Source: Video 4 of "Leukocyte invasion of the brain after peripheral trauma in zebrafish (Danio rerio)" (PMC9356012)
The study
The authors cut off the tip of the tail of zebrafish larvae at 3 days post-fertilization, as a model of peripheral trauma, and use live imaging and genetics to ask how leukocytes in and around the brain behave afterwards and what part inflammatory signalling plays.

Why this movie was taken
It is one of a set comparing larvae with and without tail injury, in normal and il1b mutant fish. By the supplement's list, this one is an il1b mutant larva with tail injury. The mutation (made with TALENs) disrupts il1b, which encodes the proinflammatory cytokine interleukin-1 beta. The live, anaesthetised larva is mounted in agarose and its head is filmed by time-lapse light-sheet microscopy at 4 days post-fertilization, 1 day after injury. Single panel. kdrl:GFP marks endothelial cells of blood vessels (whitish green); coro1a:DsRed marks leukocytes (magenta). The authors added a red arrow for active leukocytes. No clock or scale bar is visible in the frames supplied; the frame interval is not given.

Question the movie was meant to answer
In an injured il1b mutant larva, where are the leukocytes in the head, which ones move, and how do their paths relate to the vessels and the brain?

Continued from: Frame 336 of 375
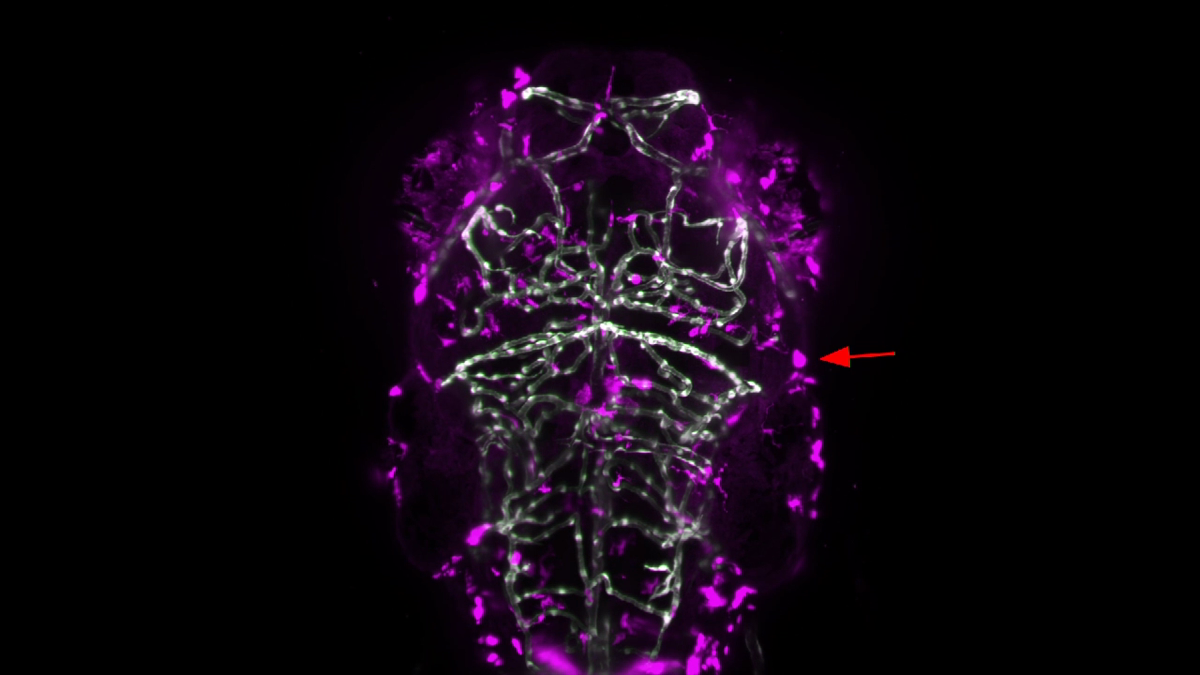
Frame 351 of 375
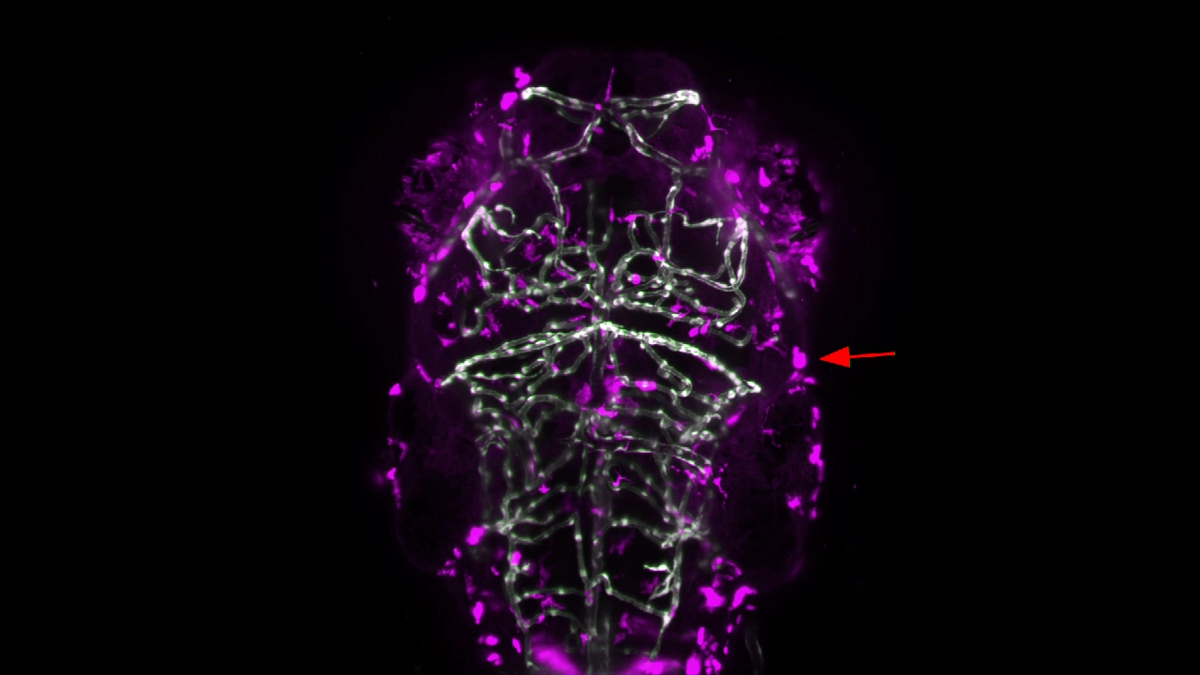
Leukocytes now appear to travel inside a forebrain vessel. In the first step, a second, elongated profile lies between the vessel walls just down the limb from the curved one at the junction; in the next step both are gone, leaving only a small spot that was there before the curved profile arrived. Arrival and loss within single steps, inside the vessel outline, is best explained by leukocytes lodging in the bloodstream and being carried away, although they could have moved out of depth. No signal is left in the tissue beside the vessel, so this does not show entry into the brain.

The arrowed leukocyte re-extends toward the snout: its rounded body gains a narrower snoutward part over a broad base that barely moves. Protrusion has probably resumed along the same axis without yet pulling the cell body forward.

The leukocyte over the eye on that side, the same cell that had crawled tailward as a rod, first loses its notch, then narrows into an upright wedge at nearly the same place, so it is reshaping without travelling. On the opposite side, the wedge beside the foremost vessel smooths into an oval. In the hindbrain, the leukocyte that left the midline cluster moves further outward along its vessel.

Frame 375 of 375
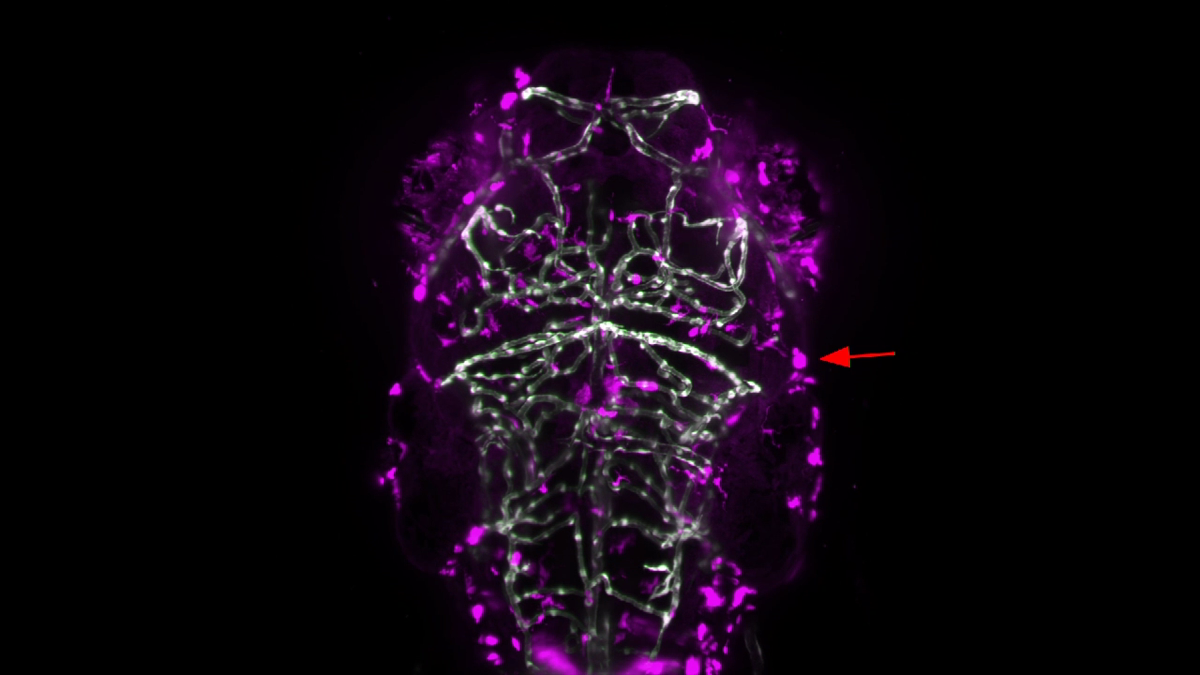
Without il1b, the arrowed leukocyte keeps its snoutward protrusion but gains nothing from it: a small knob still stands on the snoutward side of a rounded body that stays over nearly the same spot. Probably the new front lacks the grip or internal flow to pull the cell body forward. Above it, the former rod over the eye stretches into a slim, slightly curved column and edges snoutward, while the large flank cell behind the arrow draws into a compact body with a short spike. Farther back, another slender cell begins to stretch snoutward from the site used by the two earlier ones. At the front of the head, the broken hook gathers into one slanting body, which favours linked parts of one cell.

In the front midbrain, a thin upright process near the midline shortens, probably a retracting microglial arm. The leukocyte that left the midline hindbrain cluster stays apart from it along the transverse vessel, and the vessels are unchanged.

Over the whole movie, many movements were short and reversible, but several cells made sustained crawls, mostly at the periphery and one along a hindbrain vessel, with no clear entry into the brain from outside. Shape change and crawling therefore persist without il1b; whether travel or entry is reduced needs the comparison larvae.

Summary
In this injured il1b mutant, coro1a:DsRed leukocytes still protrude, contract and crawl beside a stable kdrl:GFP vessel network. The arrowed cell crawled tailward by about 0.7 body length until about frame 64, then spread, tapered and rounded in place. It slipped back by about a third of a length between frames 251 and 301, and still carried a snoutward knob at frame 375. Probably competing fronts and actomyosin contraction prevented lasting polarity.

Other cells travelled further. The leukocyte in front of the arrowed-side eye, one cell throughout, crawled tailward by about two body lengths between frames 1 and 201, then stopped over the eye. An opposite-flank cell moved snoutward by just over one. On the arrowed flank, slender cells twice crawled snoutward beside the ear region to a larger cell (frames 51–150 and 201–301). From about frame 214, a leukocyte left the midline hindbrain cluster along a transverse vessel. The movie holds 30 recorded time points, each repeated for 12–13 frames; with no clock, speeds in real time cannot be given.

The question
Partly answered. Leukocytes lie around the eyes, along the flanks, among the midbrain vessels, at the hindbrain midline and beside the hindbrain. Most travellers are peripheral, follow the head margin or eye lateral to the labelled brain vessels, and share no direction. Within the brain outline, the cell leaving the midline cluster follows a vessel, one hindbrain leukocyte shortens and shifts slowly outward, and a midbrain body opposite the arrow opens into two, one drifting tailward. At the forebrain junction (frames 314–350), profiles appear and vanish between vessel walls, probably leukocytes in the blood. I saw no clear entry from the periphery, but projection hides depth.

The companion movies allow only a rough comparison. Within the hindbrain outline over 24 time points, leukocytes swept about twice the area they occupied at one moment, against 3.3 times in the injured larva with working il1b and 1.8 in both uninjured larvae. That injured larva also shows much longer paths among hindbrain vessels. This fits reduced brain motility without il1b, but it is one larva per group, and equal frame intervals and scale are assumed.

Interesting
First, a leukocyte leaves the midline hindbrain cluster from about frame 214, separates by about frame 314 and has moved outward by roughly one body length along a vessel by frame 375. It may crawl on the vessel's surface, as a perivascular or meningeal cell, or inside it. I am sure of the movement, unsure of its depth. The original z-stacks, with single cluster cells photoconverted, would separate these.

Second, slender cells repeatedly leave one site beside the ear region and run snoutward to the same larger cell. This could be a preferred tissue track, attraction to that cell, or one resident cell repeatedly shedding or extending parts. The repetition is clear; the cause is not. Neutrophil and macrophage reporters with tracking would test it.

Third, the arrowed cell reverses its axis repeatedly after its first crawl, while its neighbour over the eye held one direction for 200 frames. Loss of il1b therefore cannot by itself explain the stalling; a missing local cue, weak adhesion or a different cell type may. Actin and PI3K reporters in mutant and normal larvae, injured and uninjured, would test this.

